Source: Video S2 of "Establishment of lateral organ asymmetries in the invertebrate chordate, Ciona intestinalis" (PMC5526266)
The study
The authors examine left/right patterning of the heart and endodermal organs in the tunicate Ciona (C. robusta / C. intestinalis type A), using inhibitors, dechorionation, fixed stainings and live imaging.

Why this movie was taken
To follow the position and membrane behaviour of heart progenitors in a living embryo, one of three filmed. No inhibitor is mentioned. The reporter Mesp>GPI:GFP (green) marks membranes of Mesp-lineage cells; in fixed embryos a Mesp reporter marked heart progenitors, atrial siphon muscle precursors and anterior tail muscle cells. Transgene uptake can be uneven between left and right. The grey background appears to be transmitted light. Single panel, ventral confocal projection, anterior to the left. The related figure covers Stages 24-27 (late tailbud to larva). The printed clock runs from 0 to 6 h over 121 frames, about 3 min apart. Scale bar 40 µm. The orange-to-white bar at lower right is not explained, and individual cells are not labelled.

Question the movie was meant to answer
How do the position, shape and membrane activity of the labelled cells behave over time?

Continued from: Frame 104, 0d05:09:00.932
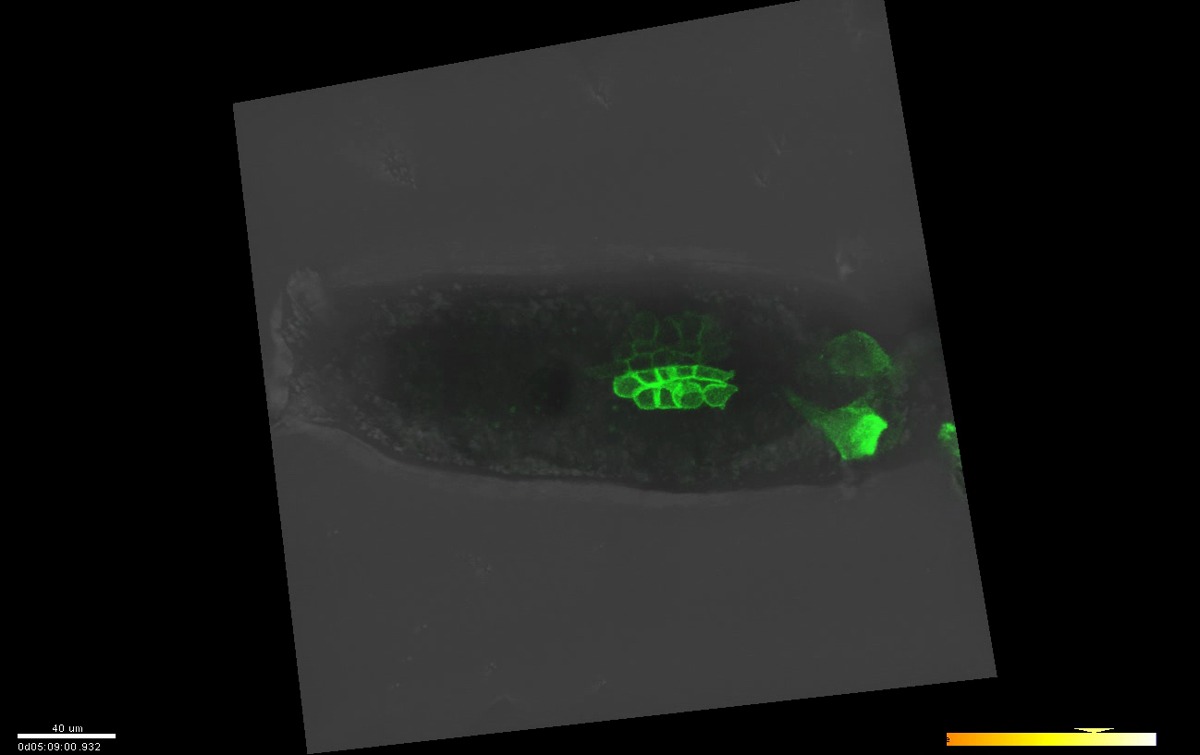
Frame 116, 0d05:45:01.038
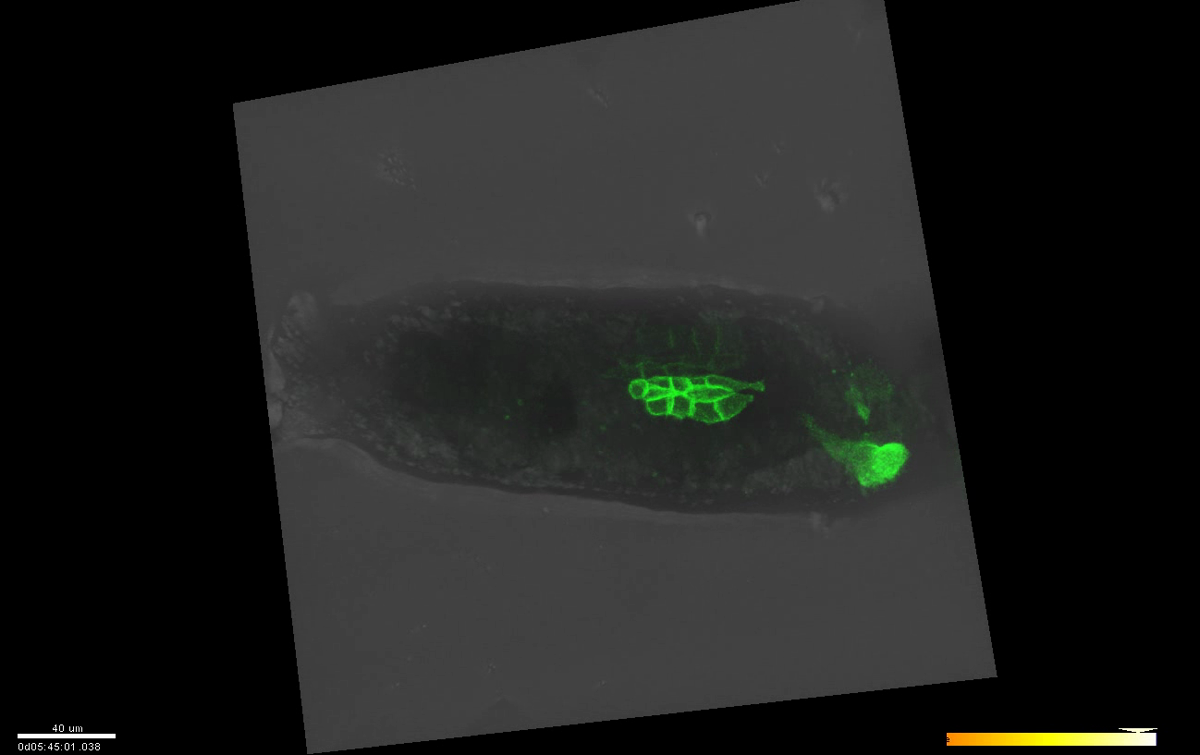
The right heart lineage group settles after its divisions, and one more cell divides at its front. Its rounded lateral daughters flatten against their neighbours within about 15 min, leaving a lateral and a medial row of brick-like cells with straight crosswalls, and a thin lens-shaped cell between them. The round front cell swells into a teardrop by 336 min; by 339–342 min a smaller round cell sits at the tip with a wedge-shaped one behind it. By descent this front cell is probably a second heart precursor, dividing about 3 h after it formed.

The rear medial cell draws out a narrow, knob-tipped stalk that changes from rounded to forked and reaches roughly 8–9 µm beyond the group by 342 min. This alone takes the overall length from about 51 to 55 µm. The body of the group instead shortens slightly, to about 46 µm, as its front moves back about 6 µm and its rear less. Active protrusion or tension could form the stalk; its changing tip favours protrusion, and it is the longest seen so far. The rear lateral cell's edge is also ragged at 312–318 min.

Left lateral contacts straighten but become fainter, so protrusions there could be missed. The left muscle shrinks to an irregular patch with bright clumps and specks, favouring degeneration over a focus change alone. The right muscle remains compact but shifts sideways with the trunk edge, suggesting slight body turning.

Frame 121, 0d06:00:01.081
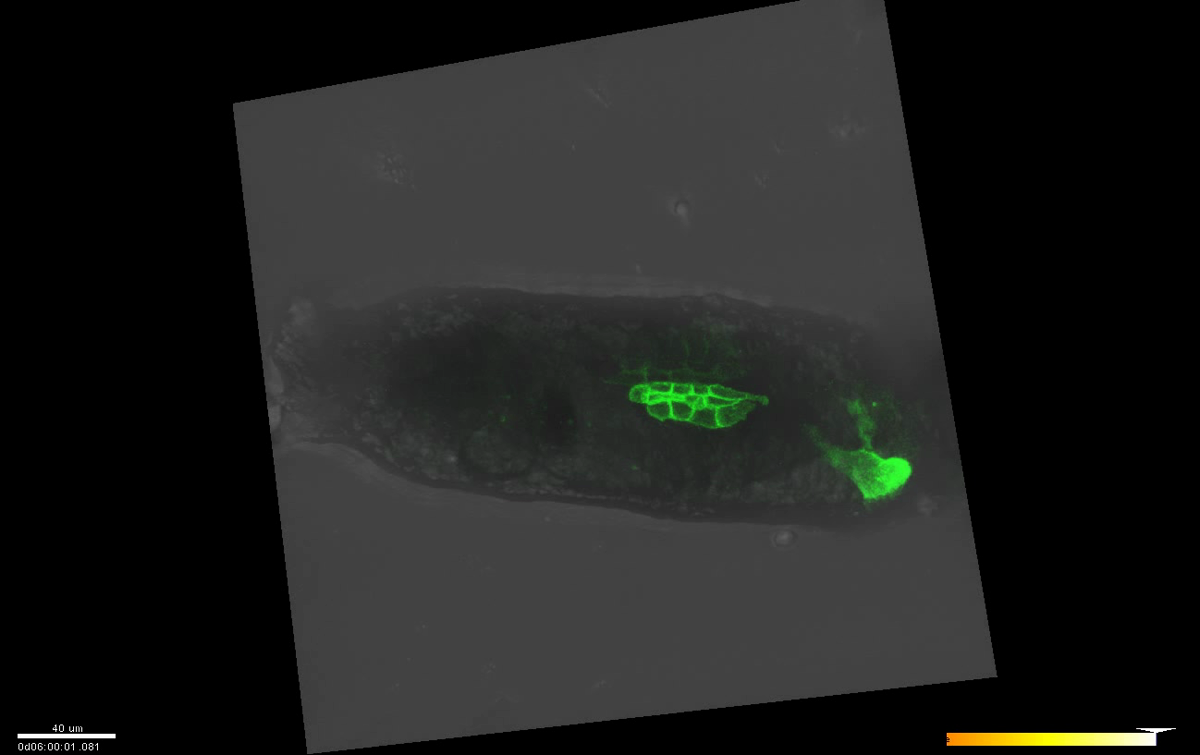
The right heart lineage group adds one more division and otherwise holds its shape. The lens-shaped cell lying between the medial and lateral rows, toward the rear, swells by 348 min. By 351 min two small rounded outlines occupy its place, and by 354 min they have flattened in behind a new crosswall. By position this is probably the rear second heart precursor, dividing about 12 min after the front one, although overlap could also reveal a deeper cell. The front cell flattens too, consistent with post-mitotic contact broadening.

The group spans about 56 µm including its rear stalk, but its body is only about 43–45 µm long, so it is not elongating. The knob-tipped stalk of the rear medial cell persists roughly 10 µm beyond the body and changes shape slightly, sometimes looking forked, which favours a lasting, active protrusion over passive drawing-out. The whole group shifts sideways about 2 µm with the trunk, supporting body turning over migration.

The left muscle patch thins to a ragged strand, consistent with continuing degeneration. As the movie ends, the right group remains a compact spindle of medial and lateral rows with small cells packed between them; the left group's contacts have faded too far to judge whether the sides differ.

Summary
The Mesp lineage builds heart and siphon muscle precursors through repeated divisions while the trunk changes shape around them. At 0 min, two compact trunk ventral groups flank the ventral midline. The probable left group divides unequally at 21 and 33 min and the right at about 63 min, bringing small medial cells, the likely first heart precursors, together at the midline. A second round follows at 117 and 126 min on the left and 156 and 168 min on the right. It probably separates second heart precursors medially from siphon muscle precursors laterally, although no fate marker confirms this.

From about 165 to 230 min, both groups stretch tailward as the trunk lengthens and narrows, so tissue pulling is probably involved. A likely first heart precursor divides near 213 min on the left, and others at 267 and 294 min on the right. Lateral cells divide again at 258 and 264 min on the left and 291 and 309 min on the right, and likely right second heart precursors at about 339 and 351 min. By 309 min the right group shows about ten cells, matching the four siphon muscle and six heart precursors counted per side in 20 h larvae (PMC3849182). It ends as a spindle with a body about 43–45 µm long plus a rear stalk.

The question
The movie answers this partly. It clearly shows position and shape: separate rounded groups at 0 min, abutting multicellular clusters at 132 min, parallel elongated cells at 192 min, and a right-hand spindle of brick-like cells at 360 min. The groups drift tailward from about 200 min and show no obvious mixing across the midline.

Membrane activity is sparse and mostly brief. A 3 µm spike stands on the right group's lateral edge from about 135 to 156 min. The right rear fingers become knobbed near 204 min, and jagged lobes appear on the lateral one at 216–219 min. From about 310 min the rear medial cell puts out a knob-tipped stalk that lasts to the end, roughly 10 µm beyond the body. None of these precedes a visible rearrangement of the group, so nothing here shows protrusions steering the cells. The left reporter fades to about a fifth of its early brightness, far more than the right's, so late left/right differences cannot be judged.

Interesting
The left group divides first in every round, the matching cells being about 40 and 30 min apart in the first, 40 in the second, and 27 and 51 in the third. The sides thus run at similar speed from different starts. In a second embryo from this series the same side leads by about 20–35 min, but in a third the opposite side leads by a few minutes in the one round compared. A fixed left-first programme is therefore unlikely, and chance or handling is simpler. I am confident of the lag but not its cause. Filming many embryos with a nuclear marker, with and without Nodal inhibition, would test it.

The right group stops lengthening near 230 min, more than half an hour before its own third-round divisions begin, so mitotic rounding cannot have started the stall. Slower trunk elongation is the likelier cause, and rounding may add to the later shortening of the body. I am moderately sure. Laser-cutting surrounding tissue while tracking both cell shape and trunk length could separate the causes.

The left tail muscle fragments after about 300 min, while the right, shorter from the start, stays compact. This probably reflects delayed injury, but early tail regression or loss of focus could contribute. I am fairly sure of the fragmentation and unsure of its cause. Cell-death markers and full-depth imaging in uncut, immobilised larvae would help distinguish them.

